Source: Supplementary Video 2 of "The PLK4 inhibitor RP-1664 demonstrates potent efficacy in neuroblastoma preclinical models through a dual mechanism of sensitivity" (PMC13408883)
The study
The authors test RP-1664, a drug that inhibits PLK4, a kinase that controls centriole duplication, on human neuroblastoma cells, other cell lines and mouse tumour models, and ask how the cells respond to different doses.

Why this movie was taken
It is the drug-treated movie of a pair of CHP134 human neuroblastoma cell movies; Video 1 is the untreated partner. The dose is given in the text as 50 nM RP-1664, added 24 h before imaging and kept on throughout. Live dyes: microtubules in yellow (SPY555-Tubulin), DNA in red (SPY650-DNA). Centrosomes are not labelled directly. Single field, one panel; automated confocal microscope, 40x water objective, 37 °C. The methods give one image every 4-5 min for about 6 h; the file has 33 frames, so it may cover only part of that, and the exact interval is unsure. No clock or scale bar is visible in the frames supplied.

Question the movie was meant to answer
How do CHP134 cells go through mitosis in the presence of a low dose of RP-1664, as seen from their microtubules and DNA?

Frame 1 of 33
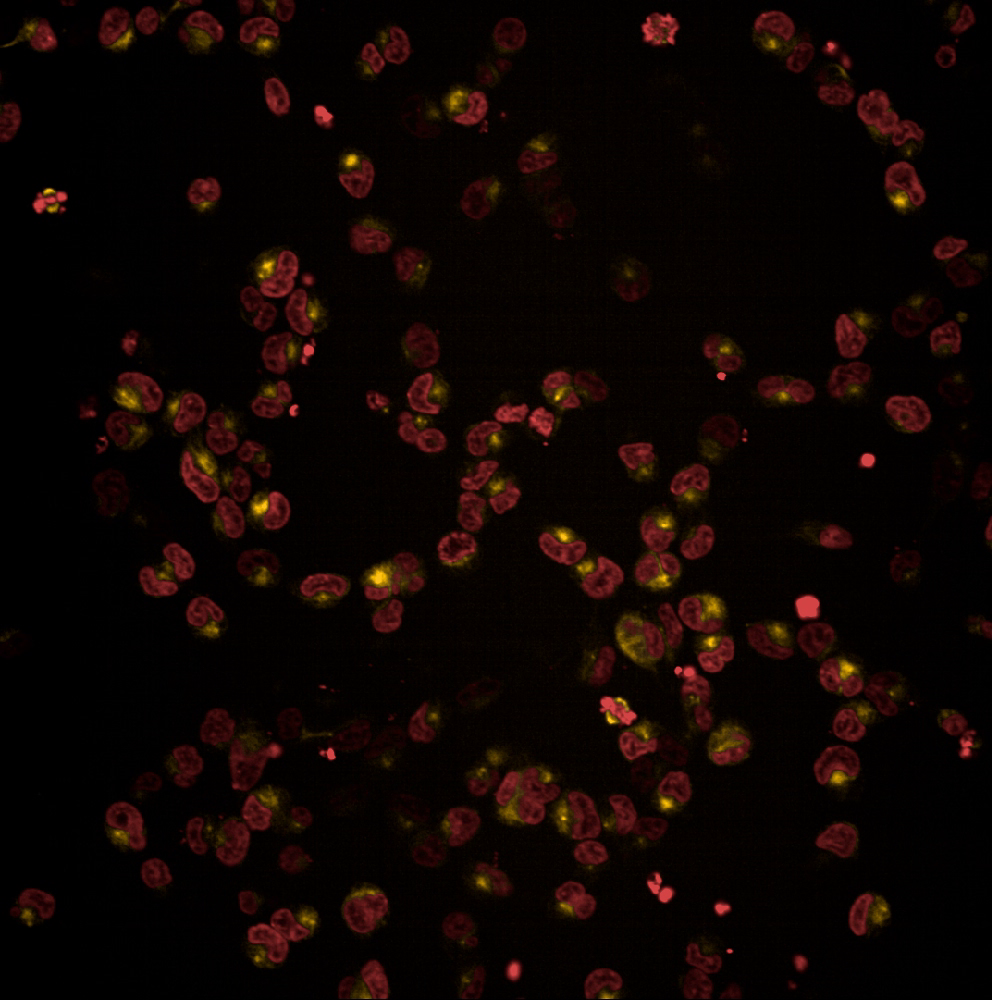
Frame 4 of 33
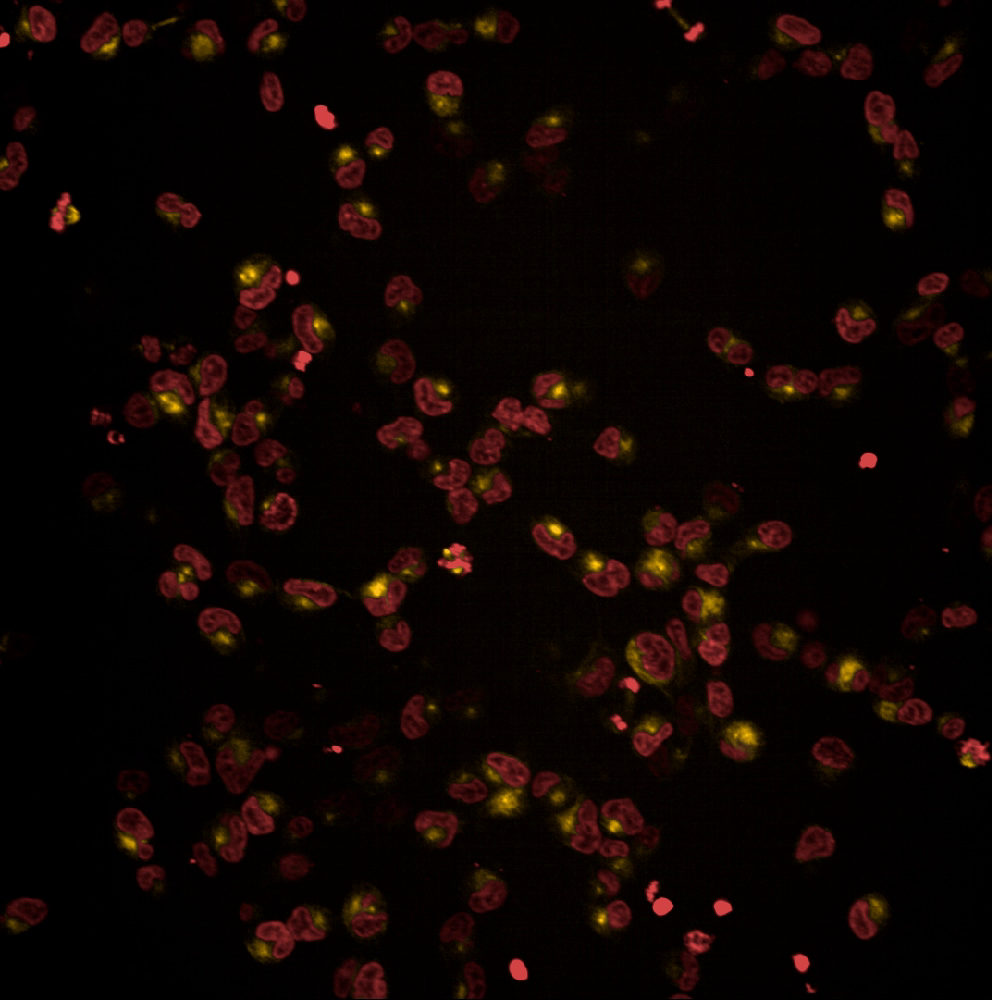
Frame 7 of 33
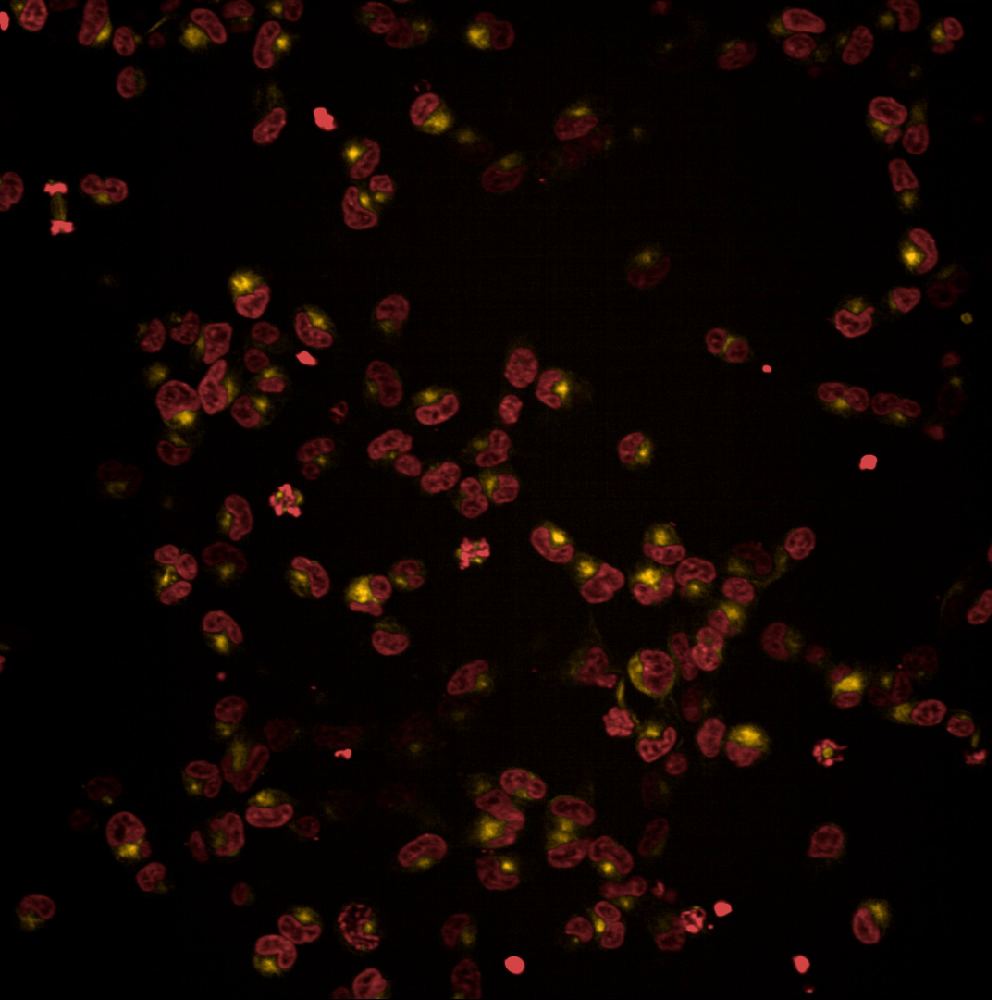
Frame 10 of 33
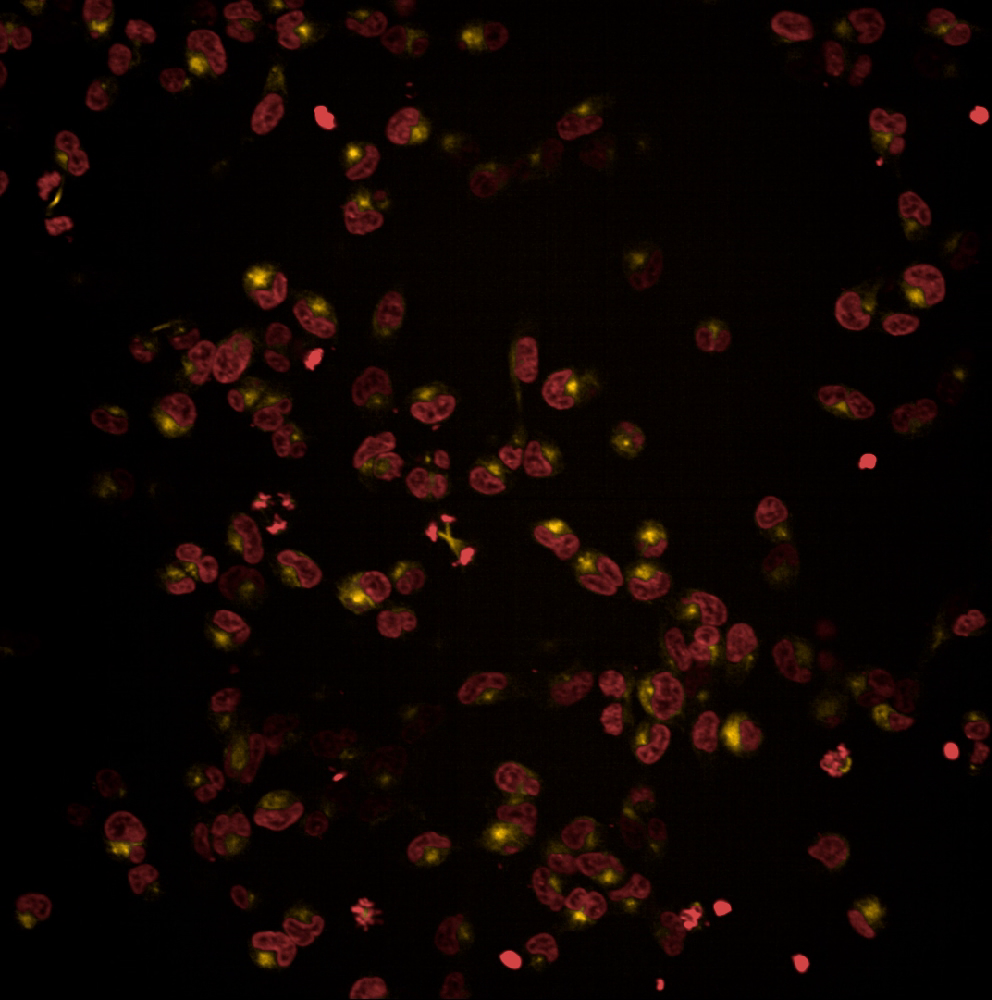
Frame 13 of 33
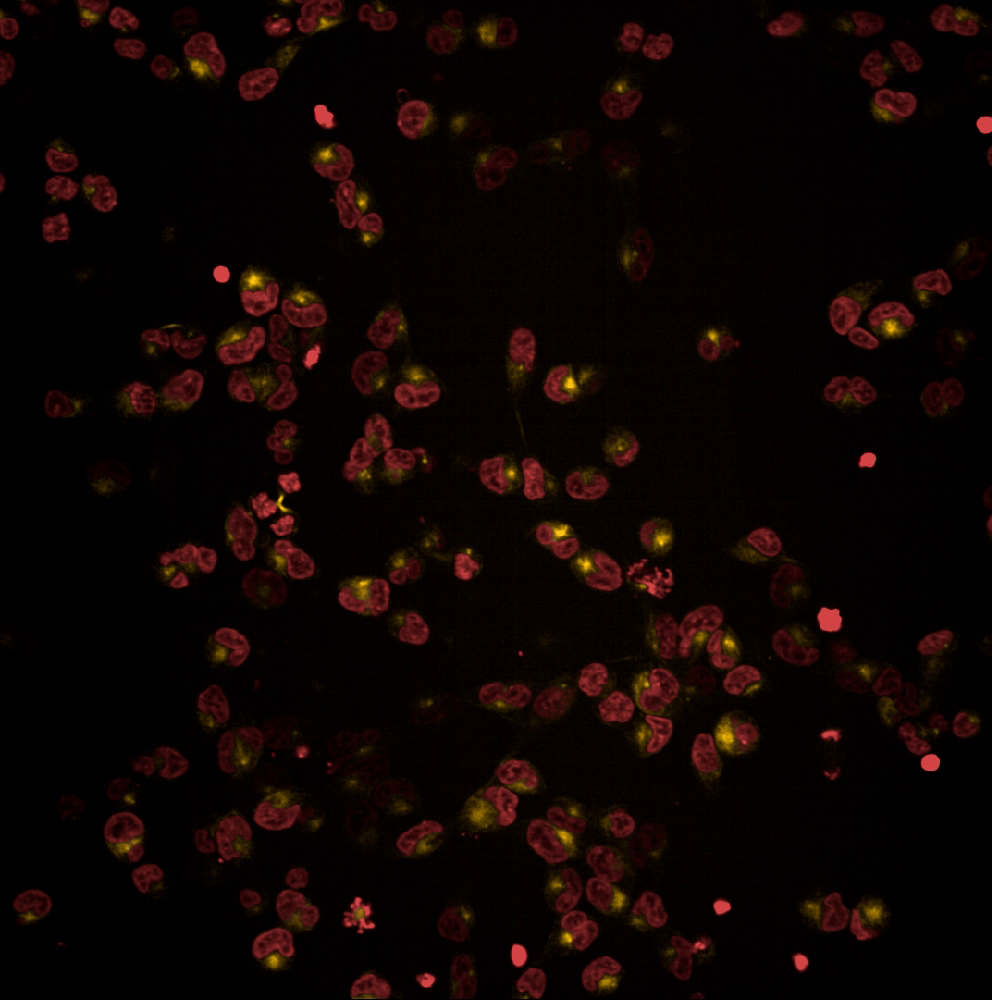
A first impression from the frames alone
The slow multipolar cell came from an interphase cell with an unusually large nucleus and a broad tubulin array. Seen: the cell that becomes the multipolar figure at frame 17 can be followed back at nearly the same place to frame 1. There it has one of the largest nuclei in the close-up, with tubulin spread along much of one side instead of one compact focus. By about frames 10-12 the array has shrunk to a small focus against the nucleus, and prophase follows at frames 15-16. It later shows about four foci (frame 27) and takes about 11 frames to reach probable anaphase. The mid-field tripolar cell came from a smaller prophase nucleus and took about 7. Inference: the slow cell may have entered mitosis with a higher chromosome content and more poles, for example after a failed division earlier in the drug. Ploidy and pole number together, not extra poles alone, might then set the delay. A large nucleus could also just mean late G2 or a flatter cell.

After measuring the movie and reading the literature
Large nucleus before one slow multipolar division
One drug-treated cancer cell that divided slowly with several spindle poles had a large nucleus beforehand, but some other large nuclei divided faster and the video cannot measure DNA content, so whether it carried extra chromosomes is untested.

The deciding test, DNA content per cell, cannot be made in this single-plane, compressed video. Whether the slow cell had extra chromosomes is therefore untested.

What is seen concerns one cell. It is correctly traced from frame 2 to prophase at frames 15-16. Its nucleus has a median section of 1230 px, around the 97th percentile of the field. Its tubulin array exceeds the 95th percentile until frame 13, while its brightest part contracts to a small focus by frames 11-12. After envelope breakdown between frames 16 and 17 it shows a Y-shaped plate and three to four poles, then a small chromatin mass from frame 28; anaphase itself is out of view. Fig. 5A's drug row is the other, mid-field tripolar cell of this movie; its 10-min panels match every second frame, so this mitosis took about 55-60 min.

Does the size mean extra chromosomes? A cell about to divide has doubled its DNA, so the fair comparison is other cells about to divide. In the untreated movie 2 of 4 such cells reach this size and 2 do not. One of the large ones divided promptly; the other was slow and surrounded by fragments, so it is a doubtful control. In the drug movie, 1 of 5 other timed cells was as large and took 7-8 frames; a cell with one large and one small nucleus took about 6; one with mostly smaller sections took at least 10. Across the six timed drug cells the size-duration rank correlation is about +0.5 before mitosis and about zero in prophase, too few cells to decide. The supposedly smaller tripolar cell differs by only 8% in prophase. The slow cell's condensed-chromatin signal is second of 11: high, not an outlier. Relative to its own field it is larger than the largest untreated cell before prophase, which counts against my reading.

The duration is not exceptional. Supplementary Fig. 3D plots 50 nM cells to about 100 min and untreated cells to about 70, and the text says this dose did not prolong mitosis.

I infer an ordinary large late-G2 nucleus in a slow multipolar division (about 60%); extra chromosomes acting with extra poles, about 20%. The cause of the delay is not shown; three poles alone do not explain it, since two tripolar cells took about 5-7 frames. The idea is also in print. A paper I opened shows drug-treated tetraploid cells with Y-plates and delay, and cites a 2008 study, unavailable to me, whose title states that extra centrosomes and/or chromosomes prolong mitosis. Only a single-cell description is new.

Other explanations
(1) Raised chromosome content from an earlier failed division, acting with extra poles: about 20%; not tested. For: size and tubulin at the top of the field for over 10 frames; lobed prophase chromatin; about 4 foci; weak positive size-duration rank. Against: D and untreated d1 are as large and fast; H had two nuclei and divided in about 6 frames; condensed signal not an outlier. (2) Delay from spindle geometry or pole number alone, size incidental: compatible with the best explanation; untested. For: long Y-shaped plate. Against: tripolar A and M took about 5-7 frames, so three poles alone do not impose B's delay. (3) Flat shape or focal plane as the main reason for the large area: about 15%. B varies 1052-1422 px; A and D change by 20-60% through the plane. Against: size high in 13 consecutive frames. (4) Wrong cell tracked: under 5%.

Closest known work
Nearest opened: PMC10257419 (passages). Same: ploidy with a spindle defect gives delay, with Y-plates and multipolar division (tetraploids 490 min, diploids 91 min in paclitaxel); it also finds undisturbed tetraploids no slower (30 vs 34 min). Different: HAP1 cells, known ploidy, paclitaxel or CENP-E inhibitor. It cites Yang et al. 2008, 'Extra centrosomes and/or chromosomes prolong mitosis in human cells' (PMC2430725), which I tried but could not open; the match rests on its title and that citation. PMC11296703 (passages): polyploidy alone does not make division need a checkpoint delay. PMC3208627 (passages): multipolar division of tetraploid cells. PMC11287020: abstract only. Left as new: only a single-cell description under RP-1664, with ploidy unmeasured.

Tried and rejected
Red-channel segmentation rejected because tubulin bleeds into red; replaced by two-colour unmixing. A fixed threshold could inflate the brighter untreated movie, so areas were repeated at each nucleus's own half level. Back-tracks of C, K and P jump to neighbours or split nuclei and were not used. Integrated DNA not attempted. Durations of C, F, G, J, K, N and P are incomplete (focus or movie end). My earlier statement that size does not predict delay is withdrawn: six cells cannot show it.

